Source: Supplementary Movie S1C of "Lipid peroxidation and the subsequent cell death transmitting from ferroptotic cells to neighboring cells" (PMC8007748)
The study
The authors trigger ferroptosis, an iron-dependent cell death involving lipid peroxidation, in mouse embryonic fibroblasts (MEFs) and NIH3T3 cells, and ask how such cells affect other cells that were not given the inducing drug.

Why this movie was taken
It is one of the erastin-treated wells in a coculture series; movies A and B are wells without erastin. Wild-type MEFs (unlabelled) were exposed to 10 µM erastin for 24 h. The medium was then exchanged to remove erastin, and MEFs from Kusabira Orange (KuO) mice were added with FITC-Annexin V. Single panel, merged: grey, optical oblique contrast; red, KuO, marking the added cells; green, FITC-Annexin V, used to assess cell death. 20x objective, one frame every 10 min for 15 h, starting 1 h after the KuO MEFs were added. The white scale bar is probably 50 µm, as in the related figure; the movie legend available does not state it.

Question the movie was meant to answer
What happens over time to the KuO MEFs and to the wild-type MEFs around them, and does either become Annexin V-positive?

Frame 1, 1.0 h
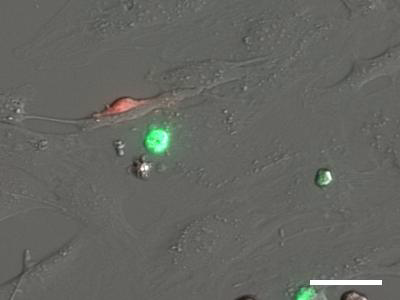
Two fibroblast populations share this dish. The unlabelled wild-type MEFs spent 24 h in erastin, which is known to block cystine import through system xc⁻. That starves cells of glutathione and weakens GPX4, the enzyme that detoxifies lipid peroxides, so iron-driven peroxidation can spread through their membranes until they rupture. The KuO MEFs were added after the medium exchange, so if they die, the threat probably comes from their neighbours, although residual erastin released by the treated cells must be kept in mind. FITC-Annexin V binds phosphatidylserine once it is exposed on the surface, or reached inside through a broken membrane, so it reports death without identifying the type.

At 1 h most wild-type MEFs are still attached, thinly spread and Annexin V-negative, with granules clustered around their nuclei; their morphology cannot reveal how peroxidised their membranes are. One KuO MEF has already attached and elongated alongside a wild-type process, its body still thick and its membrane Annexin V-negative. Just beside it lies a round cell labelled strongly across its whole body, with smaller or partly visible positive bodies elsewhere. These died before filming began, and their origin is uncertain: they may be erastin-killed wild-type cells or added cells that failed to survive plating.

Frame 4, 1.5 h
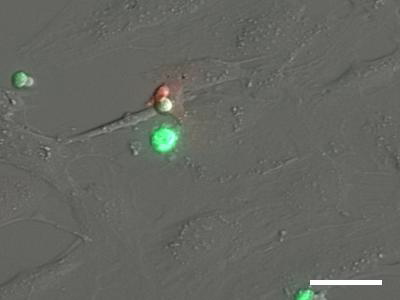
The KuO MEF is changing shape and shifting its body along the wild-type process, probably polarising and spreading rather than dying. Between 1.2 and 1.3 h its trailing end shortens and its body becomes compact, while a thin, faintly KuO-positive sheet fans out on the opposite side and persists at 1.5 h. Fibroblasts generally do this by actin-driven protrusion at the front and actomyosin contraction at the rear. Early rounding before death remains possible, but the persistent sheet argues against complete collapse.

A small, weakly Annexin V-positive round body now sits against the KuO cell. A refractile body reached this spot at 1.2 h, so it is more likely a loose dead cell or fragment that stuck there than a bleb of the KuO cell, whose own membrane shows no clear labelling. Other positive bodies change place between frames, so their arrival does not mean new deaths. The neighbouring wild-type process narrows and straightens, yet stays Annexin V-negative, as do the spread wild-type MEFs.

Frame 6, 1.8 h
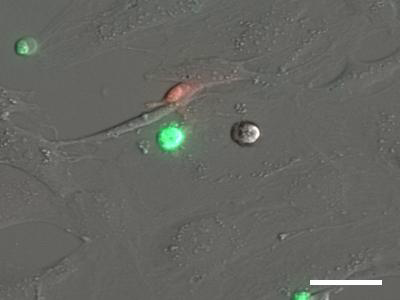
The KuO MEF is establishing a spindle shape, which weakens the idea that its earlier compaction was the start of death. Its body lengthens by 1.7 h, and by 1.8 h a tapering KuO-positive extension reaches along the neighbouring wild-type MEF, while a short process remains at the other end. This fits continued adhesion and actin-driven spreading, perhaps guided by the wild-type cell's edge. It still excludes Annexin V, although that does not rule out lipid peroxidation that has yet to break the membrane.

The weakly positive body leaves the KuO cell by 1.7 h without visible damage there, supporting a loose dead cell or fragment rather than a bleb. A lobed, refractile, Annexin V-negative cell appears at 1.7 h, and a rounder one lies elsewhere at 1.8 h. These may be one drifting cell; with no clear KuO signal, its origin is uncertain. No spread wild-type MEF clearly rounds up to produce it, and those cells remain attached and Annexin V-negative.

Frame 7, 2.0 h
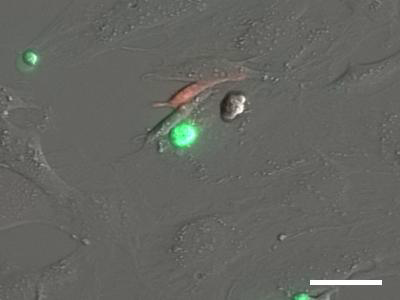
A wild-type MEF has let go at its far end and pulled in its long process. At 1.8 h the process ran taut to the neighbouring cell; by 2.0 h roughly 60 µm of it is gone, if the bar is 50 µm, leaving a shorter, thicker stub with fine threads trailing from its tip. The threads look like retraction fibres, left where membrane still clings to old adhesions. The earlier narrowing and straightening was therefore probably actomyosin tension building until those adhesions failed. Migrating fibroblasts retract tails this way, but weakened adhesion in an erastin-injured cell is also possible. The stub has no clear Annexin V signal of its own beside the bright dead cell's glow.

The KuO MEF is not dragged along: its body slims and its spindle shape persists, still Annexin V-negative, so it is anchored independently. The refractile cell is probably the same loosely held one, now displaced and lobed again. That could be blebbing or rolling, but it remains Annexin V-negative.

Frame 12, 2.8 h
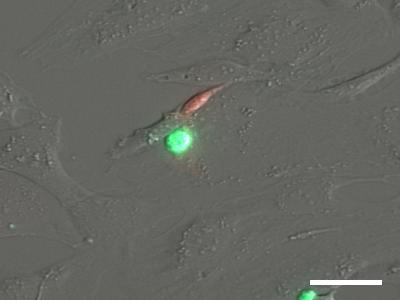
The KuO MEF is reorganising its front and rear. It pulls in its thin trailing process between 2.5 and 2.7 h, then slims into a short spindle as its extension along the upper wild-type MEF shortens. Meanwhile a faint KuO-positive sheet emerges beyond the bright dead cell by 2.7 h and is clearer at 2.8 h. It is probably a new actin-driven lamella passing beneath that corpse, although its connection to the KuO cell is hidden; KuO residue from the corpse is possible. The KuO cell remains Annexin V-negative, so compaction here looks like motility rather than collapse.

The wild-type stub that retracted by 2.0 h re-spreads roughly 25 µm along its former path, with a broader, ruffled end. This weakens the idea of failing adhesion and shows that an erastin-treated cell can still protrude.

The refractile cell passes the KuO cell, lingers near its thin process, then drifts away by 2.5 h and is gone by 2.7 h. It stays Annexin V-negative, and no attached cell has become positive.

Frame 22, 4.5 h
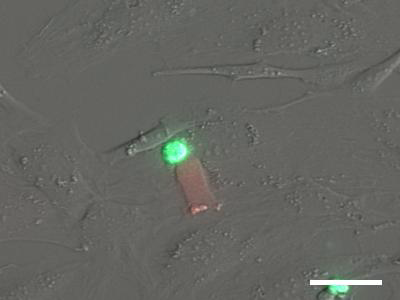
The KuO MEF has crossed beneath or beside the Annexin V-positive corpse by building a new front and then releasing its rear. Its faint lamella fans out and advances until about 4.0 h while its body stays anchored to the upper wild-type MEF. Between 3.7 and 4.0 h that anchor fails and the body recoils into a ball, passing the corpse by 4.5 h. Actomyosin contraction probably pulls it through. The sheet brightens as the ball disappears, consistent with KuO-filled cytoplasm moving into it, so it was this cell's lamella rather than corpse residue.

From 4.2 h its front stops advancing and gathers bright folds, probably ruffles or edge retraction. The cell remains Annexin V-negative, so these look more like motility than death, though early injury cannot be excluded.

The upper wild-type MEF narrows sharply by 4.5 h, and the re-spread stub tapers again. Both could reflect contraction or migration; no attached wild-type MEF has clearly become Annexin V-positive.

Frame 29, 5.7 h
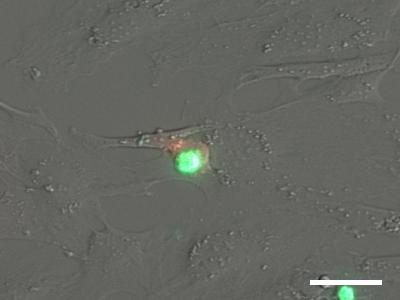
The KuO MEF reverses direction, so its advance past the corpse was only temporary. From 4.7 to 5.0 h its sheet narrows and the bright folds gather along one side, supporting edge retraction over productive ruffling. By 5.3 h the edge has snapped back into a small bead, probably as adhesions yield to actomyosin tension. A patch of KuO then appears on the corpse's opposite side, against the nearby wild-type MEF, and strengthens by 5.7 h as the old side empties: the cell is moving its cytoplasm back under or around the corpse.

Smooth, pale lobes bulge beside the corpse at 5.3 and 5.5 h. They could be motile blebs or early swelling, but withdrawal of the lower lobe favours motility. Annexin V cannot be judged within the corpse's glow.

The upper wild-type MEF retracts its tip by roughly 50 µm until 5.3 h, then broadens into a curved-edged sheet. It remains Annexin V-negative, which favours remodelling over death.

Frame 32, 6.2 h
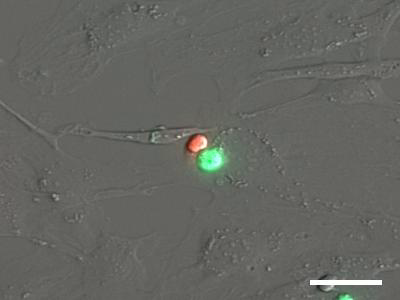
The KuO MEF abandons its spread shape and rounds up, so the reversal at 5.7 h now looks more like the start of wholesale retraction than a new direction of travel. By 5.8 h its cytoplasm gathers into a brighter mass, with one pale lobe still curving along the corpse. By 6.0 h that lobe is gone, and a smooth, compact ball persists at 6.2 h between the corpse and the spindle-shaped wild-type MEF. Actomyosin contraction and loss of adhesions probably drive this, while thickening concentrates the KuO signal.

Retained KuO and no clear Annexin V labelling argue against membrane rupture, though the corpse's glow hides the contact side. Early ferroptotic injury is now more plausible, but transient detachment or mitotic rounding could look the same.

The spindle-shaped wild-type MEF extends its far end roughly 15–20 µm toward a neighbour's straightening process, and no attached wild-type cell becomes clearly Annexin V-positive. Previously treated cells thus still protrude while the untreated cell rounds.

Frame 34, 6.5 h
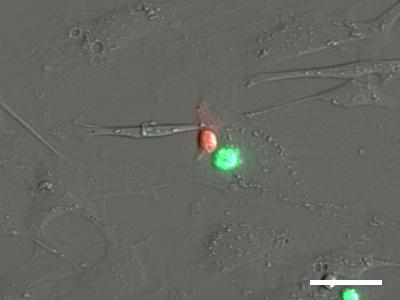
The KuO MEF is re-spreading, so its rounding was reversible and the concern about early ferroptotic injury weakens. By 6.3 h a faint KuO-positive veil emerges past the tip of the spindle-shaped wild-type MEF. By 6.5 h this veil fans out roughly 15-20 µm with a ruffled edge, while the body lengthens behind it and a short tail tapers at the opposite end. This probably reflects renewed actin-driven protrusion along a new front-rear axis. No division occurred, which also argues against mitotic rounding. The corpse separates from the cell, leaving the exposed side without clear Annexin V labelling.

The spindle-shaped wild-type MEF withdraws its far end by roughly 15–20 µm, undoing its earlier extension and leaving a forked tip. Another pulls its curved sheet into a blunt process. In a third, large clear rings appear near the granules; they may be macropinosomes or stress vacuoles. Their membranes remain Annexin V-negative, although the spindle-shaped cell carries weakly positive puncta too far from the corpse to be its glow. These are probably attached or ingested debris, and retraction or vacuolation alone does not establish death.

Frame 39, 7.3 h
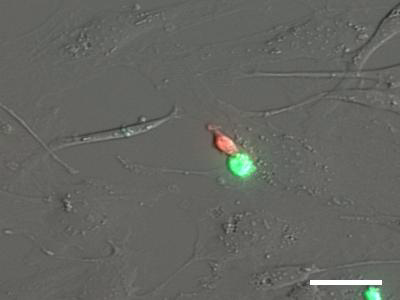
The KuO MEF collapses the front it had just built, showing that it can protrude but not yet keep a stable polarity. Its veil broadens and its rear splays into several points by 6.8 h, with one reaching the corpse. The veil then narrows by 7.0 h and is gone at 7.2 h, leaving a spindle ending at the corpse and, by 7.3 h, a small hooked tip. Adhesion to or around the corpse probably now outcompetes the failed front. Faint KuO beyond the corpse may be a new process crossing the granular wild-type MEF. The exposed KuO surface remains Annexin V-negative.

The spindle-shaped wild-type MEF moves away by roughly 20 µm, its far end reaching a neighbour's process as its near end withdraws, so its earlier retraction was not loss of motility. Its weak Annexin V puncta are more likely attached or ingested debris than whole-membrane exposure. The large rings in the third wild-type MEF shrink and disappear, favouring macropinosomes or reversible stress vacuoles over terminal swelling.

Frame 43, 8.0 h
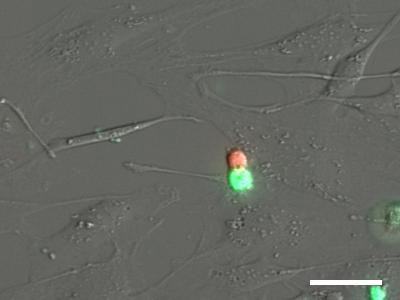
The KuO MEF loses its last visible process and rounds up against the corpse, for the second time in two hours. Its hooked tip straightens into a tapering tail by 7.7 h, the body becomes round by 7.8 h, and the tail is gone at 8.0 h. Actomyosin contraction and adhesion loss probably drive this again. Cell and corpse shift together by roughly 10 µm, suggesting they are stuck together. Annexin V signal overlaps KuO at the contact and small ring-like lobes appear on the corpse's far side, but glow and overlap prevent assigning either to the KuO cell. Its exposed surface stays negative, so injury is possible but recovery remains open.

The wild-type MEFs are still protruding: the spindle-shaped cell sends a fine process roughly 20 µm toward the KuO cell, and the upper one advances about 30 µm with a curved edge joining its two processes. A blurred, Annexin V-positive body abruptly present at 8.0 h is probably a floating dead cell above the focal plane, not a new death among attached MEFs.

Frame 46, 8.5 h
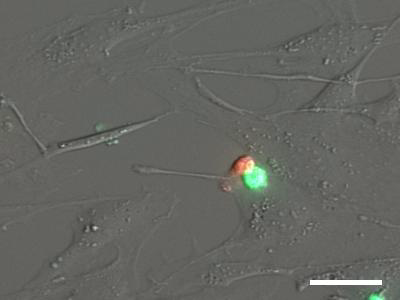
The KuO MEF is trying to re-spread, so its second rounding was also reversible. By 8.2 h a faint KuO-positive veil emerges past the corpse, near the near end of the thin wild-type process, and by 8.3 h it reaches roughly 15 µm with a curved edge. By 8.5 h this edge has gathered into a small ring-like fold, while the body elongates toward it. New actin-driven protrusion probably made the veil, but the fold suggests weak adhesion and another stalled front. A bleb is possible, though a sheet came first. The corpse swings around the cell, still stuck to it; the Annexin V–KuO overlap at their contact could be glow or early membrane injury, but the far surface stays negative.

The spindle-shaped wild-type MEF withdraws its fine process by roughly 20 µm, and an Annexin V-positive particle separates from its side, supporting debris. The upper MEF's curved edge kinks and opens, probably as adhesions release. The blurred positive body is gone by 8.2 h, consistent with a floating dead cell.

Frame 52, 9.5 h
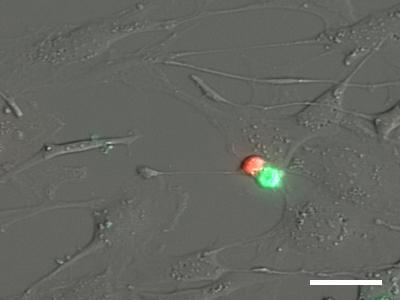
The KuO MEF makes another failed attempt to spread and rounds up for the third time. Its body first flows into the ring-like fold, which broadens into a veil by 9.0 h, supporting a stalled lamella over a bleb. By 9.2 h that veil is gone, and by 9.5 h only a fine KuO-positive thread leaves a smooth, bright ball. Contraction repeatedly overcomes weak adhesion; the cause could be injury, the attached corpse or a shifting foothold. Retained KuO and an unlabelled exposed surface argue against rupture.

The foothold does shift: an edge of the underlying granular wild-type MEF layer withdraws roughly 30 µm, and a curved boundary opens beside the pair, probably as two cells pull apart. The nearby thin process drains into a terminal bulb joined by a thread, as in tail retraction. The spindle-shaped MEF shortens its far tip, and its neighbour's process lets go after 9.2 h. These cells remain Annexin V-negative apart from attached puncta; faint signal over a MEF at the field's edge could be glow from the corpse there.

A second KuO MEF is probably entering view. Beneath the spindle-shaped cell, at the opposite edge of the field, faint KuO appears from about 9.3 h in a flat, spread sheet.

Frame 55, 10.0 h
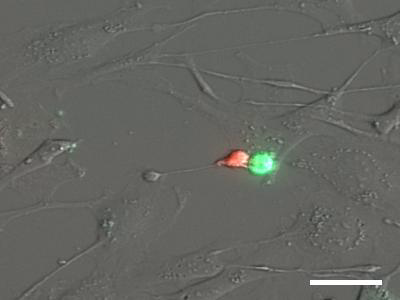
The KuO MEF comes out of its third rounding and repolarises away from the corpse. A pointed KuO-positive tip emerges by 9.7 h, and the body becomes teardrop-shaped by 9.8 h. By 10.0 h the pair has shifted roughly 10–12 µm, with the corpse trailing on short KuO-positive strands that suggest adhesion between them. The tip meets the wild-type cell's bulb-ended thread, which tilts as the pair moves, so the two are probably mechanically linked. The KuO cell may be pulling along the thread or being pulled by its tension. Its exposed surface still shows no clear Annexin V labelling, so rounding again did not mean death.

The spindle-shaped wild-type MEF holds its shape until 9.7 h, then recoils about 40 µm by 9.8 h and thickens, as expected when a tensed front loses its adhesions. Annexin V puncta move with its tip while its body stays negative, supporting attached debris. Beside the pair, the curved wild-type edge recedes by 10.0 h, widening the gap and further shrinking the KuO cell's foothold.

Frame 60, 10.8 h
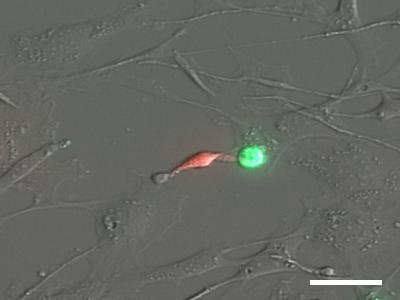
The KuO MEF is crawling away from the corpse along the wild-type thread, its most sustained directed movement since the first rounding. Its tip lengthens along the thread and its body follows by roughly 25 µm, reaching the bulb by 10.8 h. The corpse stays put until about 10.5 h, so the rear is drawn into a thin KuO-positive tether. Corpse and bulb then both shift toward the KuO cell by roughly 5–10 µm, so it is probably pulling with actomyosin tension rather than being passively dragged. Its newly exposed rear shows no clear Annexin V labelling, favouring glow over membrane injury for the earlier overlap at the contact.

The lower wild-type MEF retracts its long process by roughly 35 µm, leaving a bulbed tip and thicker body, while the spindle-shaped cell re-elongates; both remain Annexin V-negative. A positive body brightens at the field's edge from 10.2 h, but it is cut off, so a dying MEF and an existing corpse cannot be distinguished.

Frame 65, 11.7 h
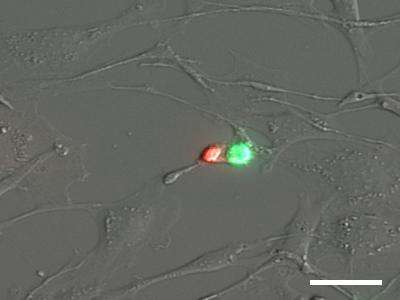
The KuO MEF abandons its crawl along the wild-type thread and rounds up for the fourth time. Its leading tip lets go first: by 11.2 h the body has shortened, by 11.3 h small folds mark the withdrawing tip, and by 11.5 h it is nearly a ball. Rear strands shorten as corpse and cell draw together from both sides, while the wild-type bulb shifts about 7 µm toward them on an exposed, KuO-negative stalk. Actomyosin contraction is probably pulling on both attachments while new adhesions fail to hold. Retained KuO and an Annexin V-negative exposed surface argue against rupture, though early injury remains possible and the contact is again hidden by glow.

A second KuO MEF does the opposite. At the far edge of the field its KuO signal strengthens and fills a thin sheet reaching roughly 60 µm into view, without clear Annexin V. Rounding is therefore not shared by every added cell, and this one is not pressed against the corpse.

The lower wild-type MEF pushes a broad sheet roughly 25–30 µm into the open gap and re-extends its bulb-tipped process, so its earlier retraction was reversible. The granular margin by the corpse gathers into a narrow strand, perhaps under tension from the pair. No attached wild-type MEF clearly becomes Annexin V-positive; the positive body at the field's edge leaves view, so its origin remains unresolved.

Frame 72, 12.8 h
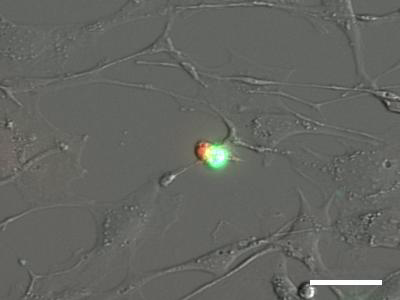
The KuO MEF stays rounded, with no new lamella so far, so this fourth rounding lasts longer than the earlier ones and makes injury more plausible. At 12.0 h the pair shifts roughly 7 µm back toward the granular wild-type margin as the bulb's stalk thins, as if tension on that side slackens. By 12.3 h the KuO cell is a smooth ball pressed to the corpse. By 12.8 h both have moved away from the margin, and the corpse partly covers the cell. KuO-positive spikes project past the corpse, probably retraction fibres or gripping processes. KuO looks duller, but remains concentrated in the ball, arguing against complete rupture. The wider Annexin V–KuO overlap could be membrane labelling or simply the corpse lying over it.

The lower wild-type MEF ruffles into the gap from 12.3 h, while its neighbour's edge draws into two horns, probably between persisting adhesions. A refractile, Annexin V-negative round cell comes into view below; its origin is unknown. No attached wild-type MEF becomes clearly positive.

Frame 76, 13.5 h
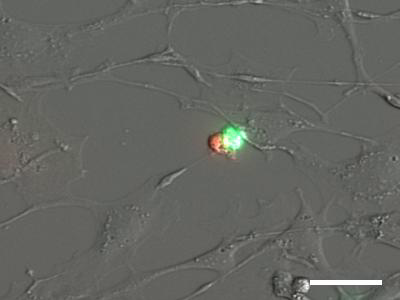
The KuO MEF is still rounded but mechanically active, holding fine attachments without building a lasting front. From 13.0 h, branched KuO-positive protrusions reach past the corpse toward the corner of the granular wild-type margin. They may be gripping processes or ruffles rather than just passive retraction fibres. Between 13.3 and 13.5 h the pair jumps roughly 10 µm to that margin, the corpse swings to the opposite side of the protrusions, and the corner straightens, as expected if a tensed attachment shortens or gives way. The bulb on the other side stretches into a spindle on a longer thread, so the pair probably still pulls on it.

As the corpse swings, newly exposed KuO membrane remains Annexin V-negative, favouring overlap over membrane labelling at 12.8 h. The KuO cell's surface looks rougher by 13.5 h, so injury remains possible.

The upper wild-type MEF pulls in a side process, while another beside the refractile cell becomes compact. Both remain Annexin V-negative.

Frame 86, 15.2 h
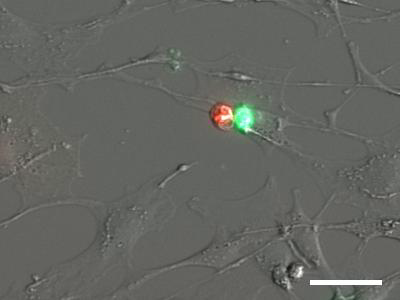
The KuO MEF now behaves more like an injured cell, while a wild-type process shows the first clear local gain of Annexin V. Smooth, thin-walled, faintly KuO-positive lobes swell from the KuO cell beside the corpse from 13.7 h, so some projections read earlier as grips or ruffles may have been blebs. These probably form where membrane detaches from the actin cortex. Clear, rounded spaces also appear in the cell body from about 14.2 h, perhaps vacuoles or blebs seen from above. By 15.2 h the cell is a rounder, patchily filled ball. It retains bright KuO and its outer surface and lobes show no Annexin V beyond the corpse's glow, so neither rupture nor death is shown.

The second KuO MEF stays flat at the edge of the field, its KuO still brightening.

The bulb-ended wild-type process reaches the pair by 14.3 h, then lets go and recoils by 14.7 h. The pair shifts about 15 µm away between 14.8 and 15.2 h, perhaps pulled by its remaining attachment.

The upper wild-type MEF's tip beads at 14.0 h, rounds into small bodies by 14.2 h, and becomes weakly Annexin V-positive from 14.5 h. The adjoining process stays negative, suggesting local fragmentation; whole-cell death is unproven. Below, another wild-type MEF still extends a curved sheet.

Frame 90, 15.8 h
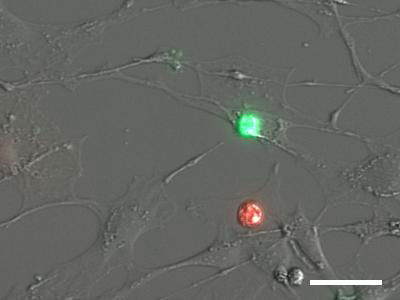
The KuO MEF has lost its last hold and comes loose, but it is not shown to be dead. It stays a blebless ball while swinging around the corpse between 15.2 and 15.7 h, as if pivoting on one remaining contact. By 15.8 h it lies about 60 µm away, over the lower wild-type MEF's sheet. That is far too fast for fibroblast crawling, so it was probably carried by fluid movement, perhaps after tension was released. The corpse stays on the granular wild-type margin, so it was anchored there too.

Separation finally exposes the KuO cell's former contact side: no Annexin V rim is evident around its outline, so the earlier overlap was mostly glow. Retained, patchy KuO argues against rupture. The freed ball measures about 16 µm across, against 12–14 µm in its earlier roundings, so modest swelling is possible, although the corpse no longer hides part of it and floating may blur its outline. Injury with failed adhesion remains plausible.

The bulb-ended wild-type process re-extends roughly 25 µm toward the pair by 15.7 h. The upper MEF's Annexin V-positive tip bodies persist without labelling spreading along its process, which supports local fragmentation.

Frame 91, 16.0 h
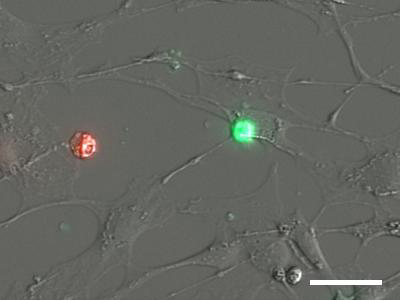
The KuO MEF is now fully detached and drifts freely. Assuming the only KuO-positive ball in view is the same cell, it travels about 125 µm in 10 min, from the lower wild-type MEF's sheet to the margin of the flat second KuO MEF, by the tip of a wild-type process. Fluid movement must be carrying it, which confirms that its adhesions have failed. Its outline is bumpier and its KuO patchier around a ring-like gap, perhaps a vacuole or simply a rolled view. It retains KuO without a clear Annexin V rim, so lost adhesion and probable injury, but not death, are shown by the end.

The second KuO MEF is still spread and shows no clear Annexin V, so at least one added cell keeps its adhesion in this well through 16 h.

A small Annexin V-positive particle lies near the wild-type cells below; it could be shed membrane or drifting debris.

The bulb-ended wild-type process extends roughly 5 µm and meets the corpse, which shifts slightly toward it. Attached wild-type MEFs remain largely spread and Annexin V-negative; the upper MEF's labelling stays confined to its tip bodies. Spread of death to the KuO cell therefore remains unproven here.

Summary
Erastin is known to block cystine uptake, which weakens GPX4 and lets lipid peroxides accumulate; untreated KuO MEFs test whether injury reaches neighbours. The central KuO MEF started attached and elongated (1.0 h), crossed past an Annexin V-positive corpse with a broad lamella (4.5 h), then pulled back and rounded (6.2 h). It re-spread by 6.5 h, but further fronts failed and it rounded at 8.0 and 9.5 h. A crawl along a wild-type thread (10.2–10.8 h) ended in a fourth rounding (11.5–11.7 h) without recovery. Lobes swelled from 13.7 h; it came loose by 15.8 h and was drifting at 16.0 h. Contraction against weakening adhesion probably drove these cycles. A second, faint KuO MEF became visible at the field's edge from about 9.3 h and stayed flat to the end. The treated wild-type MEFs mostly stayed attached and motile while gaps opened between them. Gaps also opened in the two wells without erastin (movies A and B), so this thinning cannot be credited to erastin; prolonged time in Annexin V binding buffer, which the movie legend names as the medium, is a possible shared cause.

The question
Partly answered. The central KuO MEF lost its spread shape and adhesion but did not clearly become Annexin V-positive: overlap with the corpse was mostly glow, and no rim was seen after separation (15.8 h). One wild-type MEF gained weak Annexin V only on bodies at its tip (from 14.5 h); the brightest corpses predate filming. The controls sharpen this. In movie A a rounded KuO MEF flattened within about 1.5 h and stayed flat to 16 h, and in movie B the KuO MEFs followed stayed attached, although one narrowed. In erastin wells D and F, KuO MEFs also collapsed into KuO-retaining balls, from about 7.5–8 h, that did not visibly re-spread. Lasting collapse therefore goes with the erastin wells, but not in every cell, as the second KuO MEF here shows. The movie suggests injury in an untreated cell without showing death, ferroptosis or transmission; a ferroptosis inhibitor and a residual-erastin control are still needed.

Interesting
First, the KuO cell recovered from three roundings before the fourth persisted (6.2–11.7 h). Adhesion or polarity may fail before membrane integrity does. I am confident of the cycles, unsure of the cause. Imaging paxillin and a lipid-peroxidation probe, with and without ferrostatin-1, would test this.

Second, the KuO cell that collapsed stayed joined to a corpse for hours, drawing out KuO-positive strands (8.0–10.8 h), whereas the flat one had no such partner in view. In other cells, lipid peroxidation passes between closely apposed membranes and needs extracellular iron, while supernatant from ferroptotic MEFs did not kill recipients (PMC11947162). Attachment here is likely; transfer is speculative, and one pair of cells cannot show that contact mattered. Placing corpses with or without prior peroxidation beside KuO cells, with and without an iron chelator, would test it.

Third, beads at a wild-type MEF's tip became Annexin V-positive about half an hour after they formed, while the adjoining process stayed negative (14.0–16.0 h). This may be local membrane shedding rather than whole-cell death; I am moderately sure, since stuck debris is possible. A membrane label plus a dye that enters ruptured cells, followed for longer, would tell.

